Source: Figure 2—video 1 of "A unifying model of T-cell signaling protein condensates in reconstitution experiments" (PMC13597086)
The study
The authors build mathematical models of how the T-cell adapter protein LAT behaves on a membrane when it is crosslinked, and compare them with cell-free experiments. The cytoplasmic tail of LAT is attached by a His-tag to a supported lipid bilayer and pre-phosphorylated. No phosphatase is normally included in such experiments. The crosslinkers Grb2 and SOS1 are added to the fluid above the bilayer.

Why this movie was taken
It is the example experimental recording that the models are meant to explain. There are no cells. Single panel, greyscale: fluorescently labelled LAT imaged by total internal reflection fluorescence (TIRF) microscopy; brighter means more LAT. One frame per minute, 62 original frames (about 61 min); the file has 266 frames, so many are repeats. No clock is printed, and the moment of crosslinker addition relative to the first frame is not stated. Red scale bar 5 µm.

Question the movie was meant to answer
How is LAT distributed over the bilayer during the recording, and does this change with time, and if so when and how fast?

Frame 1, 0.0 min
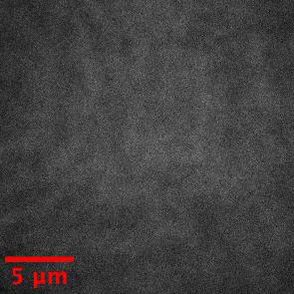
LAT is the scaffold that T cells phosphorylate on several tyrosines after receptor engagement. Here only its cytoplasmic tail is present, His-tagged to a supported lipid bilayer, so it should diffuse freely in two dimensions. Three of its phosphotyrosines readily bind the SH2 domain of Grb2 (PMC13643308), and Grb2's SH3 domains bind proline-rich motifs on SOS1. A Grb2–SOS1–Grb2 bridge can therefore join two LAT molecules, and because LAT has several binding sites, bridges can branch into a network. In other reconstitutions this crosslinking condenses LAT into a dense two-dimensional phase, and condensation helps release SOS from autoinhibition (PMC9718779). LAT is already phosphorylated and normally no phosphatase is included to remove the docking sites, so the experiment asks whether crosslinking alone reorganises LAT, and on what timescale.

At this first time point LAT is spread across the bilayer as a single, nearly uniform population: its fluorescence is dim and grainy, with no bright, sharp-edged domains or LAT-depleted gaps, even in the close-up. The faint, broad variations are probably uneven illumination rather than LAT-rich regions. This fits freely diffusing LAT, but small crosslinked oligomers below the optical resolution would look the same, so the frame cannot tell whether Grb2 and SOS1 have already arrived.

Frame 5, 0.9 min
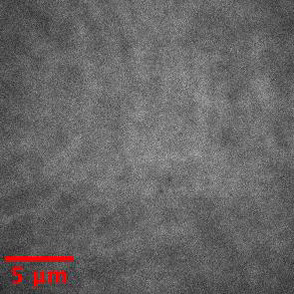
LAT has not yet condensed: it still covers the bilayer as one continuous population, with no sharp-edged LAT-rich domains. Its signal rises by rather more than half, and almost equally in every part of the field. Crosslinking redistributes LAT already on the membrane, so it should brighten some regions at the expense of others. The grain grows much less than the signal, as expected when more light is detected, so display scaling alone is unlikely. A change in focus or TIRF illumination is the likelier cause, although extra LAT binding from solution or a change in dye brightness cannot be excluded.

The broad mottling keeps its pattern while brightening, which supports the earlier reading of uneven illumination. LAT tethered to a fluid bilayer typically diffuses at around a square micrometre per second, so loose patches a few micrometres wide should disperse within a minute.

A few faint, small dark spots are now discernible near the centre. They could be the first LAT-poor gaps or small bilayer defects, but they barely exceed the noise, so only their growth or persistence would show that LAT is separating.

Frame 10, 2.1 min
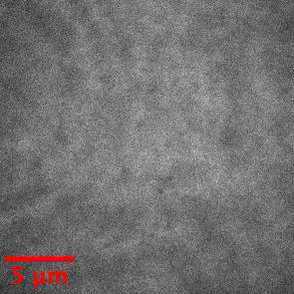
LAT remains a single continuous population: about two minutes in, no LAT-rich domain with a sharp edge has appeared. The signal is only about a tenth brighter than a minute ago, again evenly across the field, so the earlier rise is slowing rather than finished. A smoothly decelerating rise fits focus or illumination settling, or a last fraction of LAT binding, better than a single abrupt adjustment. If Grb2 and SOS1 are already present, the bridges have so far built at most oligomers too small to resolve. A lag is plausible, because a spanning network needs enough bound Grb2 and SOS1 for each LAT to hold several partners, but late crosslinker addition would look the same.

The small dark spots near the centre recur in almost the same places, slightly more diffuse but not clearly larger. They are therefore probably real rather than noise. Their fixed position fits small bilayer defects that exclude LAT, although early LAT-poor gaps cannot be ruled out. The broad mottling also largely keeps its pattern, as expected from uneven illumination, so it is not yet evidence of LAT separating.

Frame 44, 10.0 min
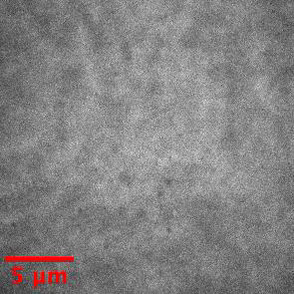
LAT still has not condensed. Ten minutes in, it covers the bilayer as one continuous population, with no sharp-edged LAT-rich domain and only a slight, gradual, field-wide brightening. At about a square micrometre per second, free LAT could cross this whole field in eight minutes, so slow diffusion alone would not explain the absence of domains. More probably the crosslinkers have not arrived, or Grb2–SOS1 bridges are still too few to link LAT beyond small, unresolved oligomers.

LAT stays depleted at the same small dark spots near the centre. They have not steadily widened or merged, which strengthens the case for fixed bilayer defects. A few other faint spots below and beside them are now slightly clearer, but they barely exceed the noise, so early LAT-poor gaps remain only a possibility. The broad mottling also largely holds its place, still favouring uneven illumination, although this recording cannot exclude a fraction of immobile LAT.

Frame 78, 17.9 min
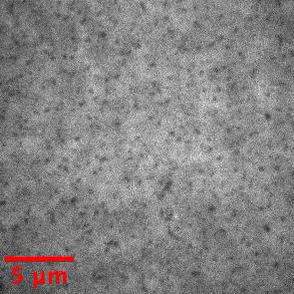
LAT has begun to separate, by opening LAT-poor gaps in a continuous LAT-rich layer rather than by forming isolated bright islands. The change begins gradually: faint gaps strengthen from about 11–12 minutes and can be made out across the bilayer by 14–15. By 17.9 minutes they are numerous and darker, roughly half a micrometre wide and about 1.2 µm apart. The average LAT signal meanwhile stays constant to within about one percent, so LAT is being moved sideways rather than lost or newly bound.

Grb2–SOS1 bridges have probably linked LAT into an extended network that is drawing together and leaving small areas uncovered. All parts of the field start within a few minutes of one another, which suggests that crosslinking crossed a threshold across the membrane rather than spreading from one seed. Slow focus drift could sharpen the gaps, and without a lipid label new bilayer holes cannot be excluded, but neither readily explains such a progressive, field-wide increase.

The older central spots have darkened and partly elongated, so the fixed-defect reading is weaker; they may be early gaps or defects where gaps open easily. The broad mottling persists, still favouring uneven illumination.

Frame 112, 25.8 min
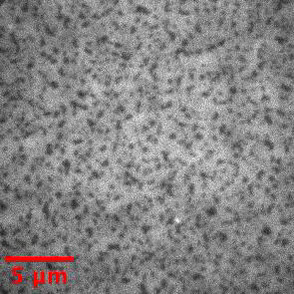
LAT is separating further: its crosslinked layer stays continuous while LAT-poor gaps multiply and deepen across the whole bilayer. The contrast climbs at an almost constant pace, the typical gap going from about a quarter to over a third dimmer than its surroundings. By 25.8 minutes gaps are dense throughout, typically about half a micrometre across their narrow dimension, and some are elongated or joined into short chains.

Grb2–SOS1 bridges are probably still drawing LAT into denser network. With LAT-rich material as the majority, the depleted phase appears as holes. Earlier work on this system linked frustrated, slow condensation to limited bond availability (Sun et al., 2022), which could explain this gradual growth. A slow supply of crosslinker is an alternative. For comparison, LAT with Grb2 alone condensed within about six minutes in another study (PMC9181613).

Several larger gaps and the upper chain stay nearly in place for minutes, whereas droplets of a fluid phase would more readily wander and round up. That suggests a gel-like network, although gaps pinned at bilayer defects would also stay put. The continued field-wide growth makes pre-existing defects insufficient as the main explanation.

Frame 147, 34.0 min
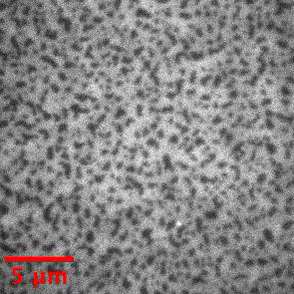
LAT is still separating, but it now does so mainly by deepening and widening the gaps it has already opened. About nine in ten gaps can be traced back four minutes to a gap already there, whereas more of them were new earlier. Gap depth keeps rising at the same steady pace, to about half the surrounding signal by 34 minutes. The gaps are roughly 0.5 to 0.6 µm across their narrow dimension, and more neighbours have joined into short, bent segments over a micrometre long, while the LAT-rich layer remains continuous between them.

Apart from a slight shared drift, gaps keep irregular shapes and roughly micrometre spacing. LAT therefore seems to leave gaps locally, with little wandering or rounding. Single Grb2–LAT contacts last only about 50 ms in other work (PMC13643308), so such slowness probably comes from many bonds acting together in a gel-like network rather than from any one long-lived bond. Pinning to the glass or bilayer defects could also hold gaps in place.

A compact bright speck, perhaps a LAT aggregate, shows no clear sharpening over this interval, so improving focus is a less likely cause of the rising contrast.

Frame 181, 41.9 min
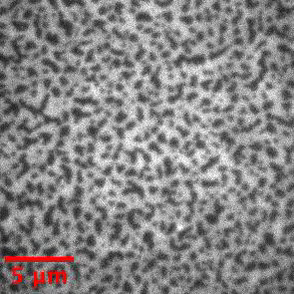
LAT is still being redistributed: its crosslinked layer grows denser while its gaps deepen, lengthen and join. The change continues at a steady pace. Gaps darken as the LAT-rich strands between them brighten, and the average signal over the field does not change measurably, as expected if LAT moves from depleted to dense regions; photobleaching alone would dim both. By 41.9 minutes some neighbouring gaps have linked into bent channels 2 to 3 µm long, yet LAT-rich material still forms a connected mesh.

Most individual gaps remain recognisable apart from a small shared drift, and typical spacing stays near 1.2 µm. Contrast that grows at fixed spacing resembles the early stage of spinodal-like separation, although this growth is nearly linear rather than the exponential rise expected for its simplest form. Grb2–SOS1 bridges are probably still drawing LAT into a network too slow-moving to round up, although pinning to the support could also hold it. The channels show little rounding, which again favours a gel-like layer over a freely flowing liquid. Nothing suggests the process has finished.

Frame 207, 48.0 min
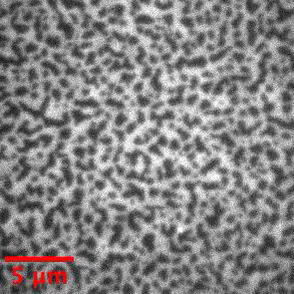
LAT is still separating, now increasingly by losing the narrow LAT-rich bridges between neighbouring gaps. The number of separate gaps falls while their centres stay put. Near the centre, two gaps that were divided by a thin, partial bridge merge by about 44 minutes into a dumbbell nearly 2 µm long. It persists to 48 minutes without rounding up. Elsewhere a row of gaps has become an almost continuous bent channel, and an arch-shaped gap now nearly encloses a bright LAT patch. The layer is shifting from a sheet with holes toward a labyrinth, although LAT-rich strands remain connected overall.

Gaps deepen and strands brighten at the same steady pace as before, while typical spacing stays near 1.2 µm. LAT therefore probably moves over short distances, from thin bridges into adjacent dense strands, as the Grb2–SOS1-linked network tightens. The persistent bent shapes still favour a gel-like network or pinning over a freely flowing liquid. No plateau is evident yet.

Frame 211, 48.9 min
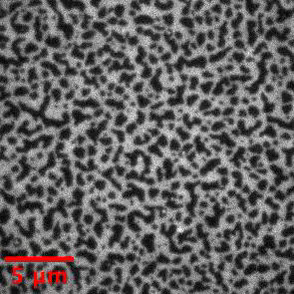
LAT keeps essentially the same network over this minute, although its gaps abruptly become much darker and sharper everywhere. Redistribution should brighten the strands as the gaps empty, but here the strands dim too, and the arch, dumbbell and bent channels stay put. The previous view is reproduced well by slightly blurring this one and adding a uniform haze worth about a quarter of its mean signal. A refocus or TIRF adjustment that removed haze and blur therefore explains the jump better than a burst of condensation, though some real condensation cannot be excluded.

The clearer view shows LAT in two sharply bounded states: strands of fairly even density and gaps holding several-fold less LAT. That fits a dense and a dilute phase, with Grb2–SOS1 bridges probably setting the density of the rich one. Tiny gaps, about a quarter of a micrometre wide, are now visible between the larger ones and were probably blurred before.

Haze and blur must have hidden small or shallow gaps and made deep ones look partly filled, so the true onset of the gaps and the depths seen before this minute are less certain.

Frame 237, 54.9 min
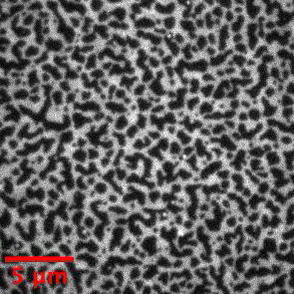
LAT is still reorganising slowly, with its dense network opening further along lines already laid down. Neighbouring gaps merge as the thin LAT strands between them give way, so the number of separate gaps falls by roughly a third in six minutes, while the arch and dumbbell stay recognisable. Most of the tiniest gaps survive: well over half are still small and separate, and nearly all the rest have grown or joined a neighbour rather than closed. Strands brighten steadily as they narrow. Gap centres darken little, having already lost most of their LAT, and the average signal stays constant. That fits LAT retreating into a shrinking, denser strand network.

From about 52 minutes a few compact bright specks stand out, some among clustered small gaps, and they brighten steadily. They may be LAT from broken strands that has pulled into dots, or growing aggregates.

Sharpness has not fallen back since 48.9 minutes, so that jump was a lasting change, and growth since then is gradual. Slow merging without rounding still favours a gel-like or pinned network, and nothing yet suggests an end point.

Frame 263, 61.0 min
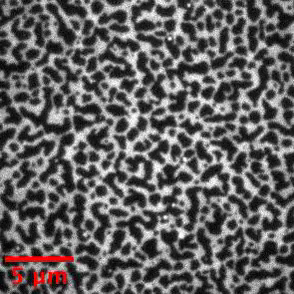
LAT ends the recording still reorganising, but slowly, with most of its network recognisable over the last six minutes. Strands brighten and narrow further while gap centres darken only slightly and the average signal stays constant, which fits continued LAT redistribution. More barriers give way, so about a quarter of the separate gaps disappear by merging into longer channels. The arch and dumbbell persist, and spacing stays near 1.2 µm, so the pattern changes by fusion of gaps rather than by growing in scale. The compact bright specks keep brightening, as expected if they are still collecting LAT.

Some tiny gaps remain inside dense LAT patches. In a freely flowing liquid, such small gaps should shrink as larger ones grow, so their survival, and the growth of others, favour a gel-like network held by Grb2–SOS1 bridges, or pinning to the support.

Overall, LAT stays nearly uniform for about 11–14 minutes, then separates at a nearly steady pace over roughly the next 45–50 minutes into a labyrinth, without clear reversal or a final plateau. The true lag after crosslinker addition remains unknown.

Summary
LAT's tail, tethered to a fluid bilayer, should diffuse freely until Grb2 and SOS1 bridge its phosphotyrosines. Because each LAT can hold several Grb2 molecules, these bridges can branch into a network. From 0 to about 11 minutes LAT stays one nearly uniform population; its early, decelerating field-wide brightening probably reflects focus or illumination. From about 11–14 minutes small LAT-poor gaps appear across the bilayer, and by 17.9 minutes they are numerous. They deepen at a nearly constant pace. By 34 minutes they are about 0.5–0.6 µm wide within a continuous LAT-rich layer, and few new ones are opening. By 48 minutes many have joined into bent channels while the strands between them have brightened. The average signal stays constant from 10 to 48 minutes, as expected if LAT moves into the dense network. The abrupt sharpening at 48.9 minutes is probably refocusing or a TIRF adjustment that removed haze, because the pattern stays put. At 61 minutes LAT forms a largely connected labyrinth, still slowly merging its gaps at a spacing near 1.2 µm. With no phosphatase normally present, Grb2–SOS1 links probably hold LAT in a slow, gel-like network, although pinning to the support could look similar. Single Grb2–LAT contacts last only about 50 ms in other work (PMC13643308), so slowness would have to come from many bonds together or from a limited supply of bonds.

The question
The movie answers this partly. It shows clearly that LAT changes from nearly uniform (0 and 10 minutes) to a layer pierced by LAT-poor gaps (17.9 and 34 minutes), then to a connected network of dense strands around merged gaps (48 and 61 minutes). Gaps begin to emerge at about 11–14 minutes and the contrast then grows almost linearly over the next 45–50, without bursts, clear reversal or a plateau. Exact onset and true depth are less certain, because haze and blur before 48.9 minutes could hide small or shallow gaps. The lag after crosslinker addition cannot be measured, and neither can the mechanism: crosslinkers, binding and bond lifetimes are not imaged.

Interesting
1. LAT separates by opening holes in a dense layer, and these widen until only strands remain. From 48.9 to 61 minutes the strands shrink from about 54 to 47% of the area while their cores brighten by about 16%. This resembles viscoelastic phase separation, in which a slow dense network under stress ruptures at its weak parts (PMC7875975). I am fairly sure of the sequence and moderately sure of the analogy. Varying LAT density and measuring calibrated strand density and gap area over time would test it.

2. Bent channels such as the dumbbell and arch persist without rounding, and tiny gaps survive or grow beside large ones; almost none close. This suggests a nearly arrested gel, but pinning is possible; my confidence is moderate. Photobleaching recovery and single-molecule tracking in strands, with a lipid label and a cushioned bilayer, could separate these. Adding phosphatase late would show whether the network can still dissolve, as the related EGFR-tail–Grb2 condensate did within a minute (PMC9181613).

3. A few compact bright specks stand out from about 52 minutes, some among clustered gaps, and brighten steadily to the end. They may be collapsed strands or growing aggregates; my confidence is low. Faster imaging with locked focus and labelled Grb2 or SOS1 would show whether strands retract into them and whether they contain crosslinkers.

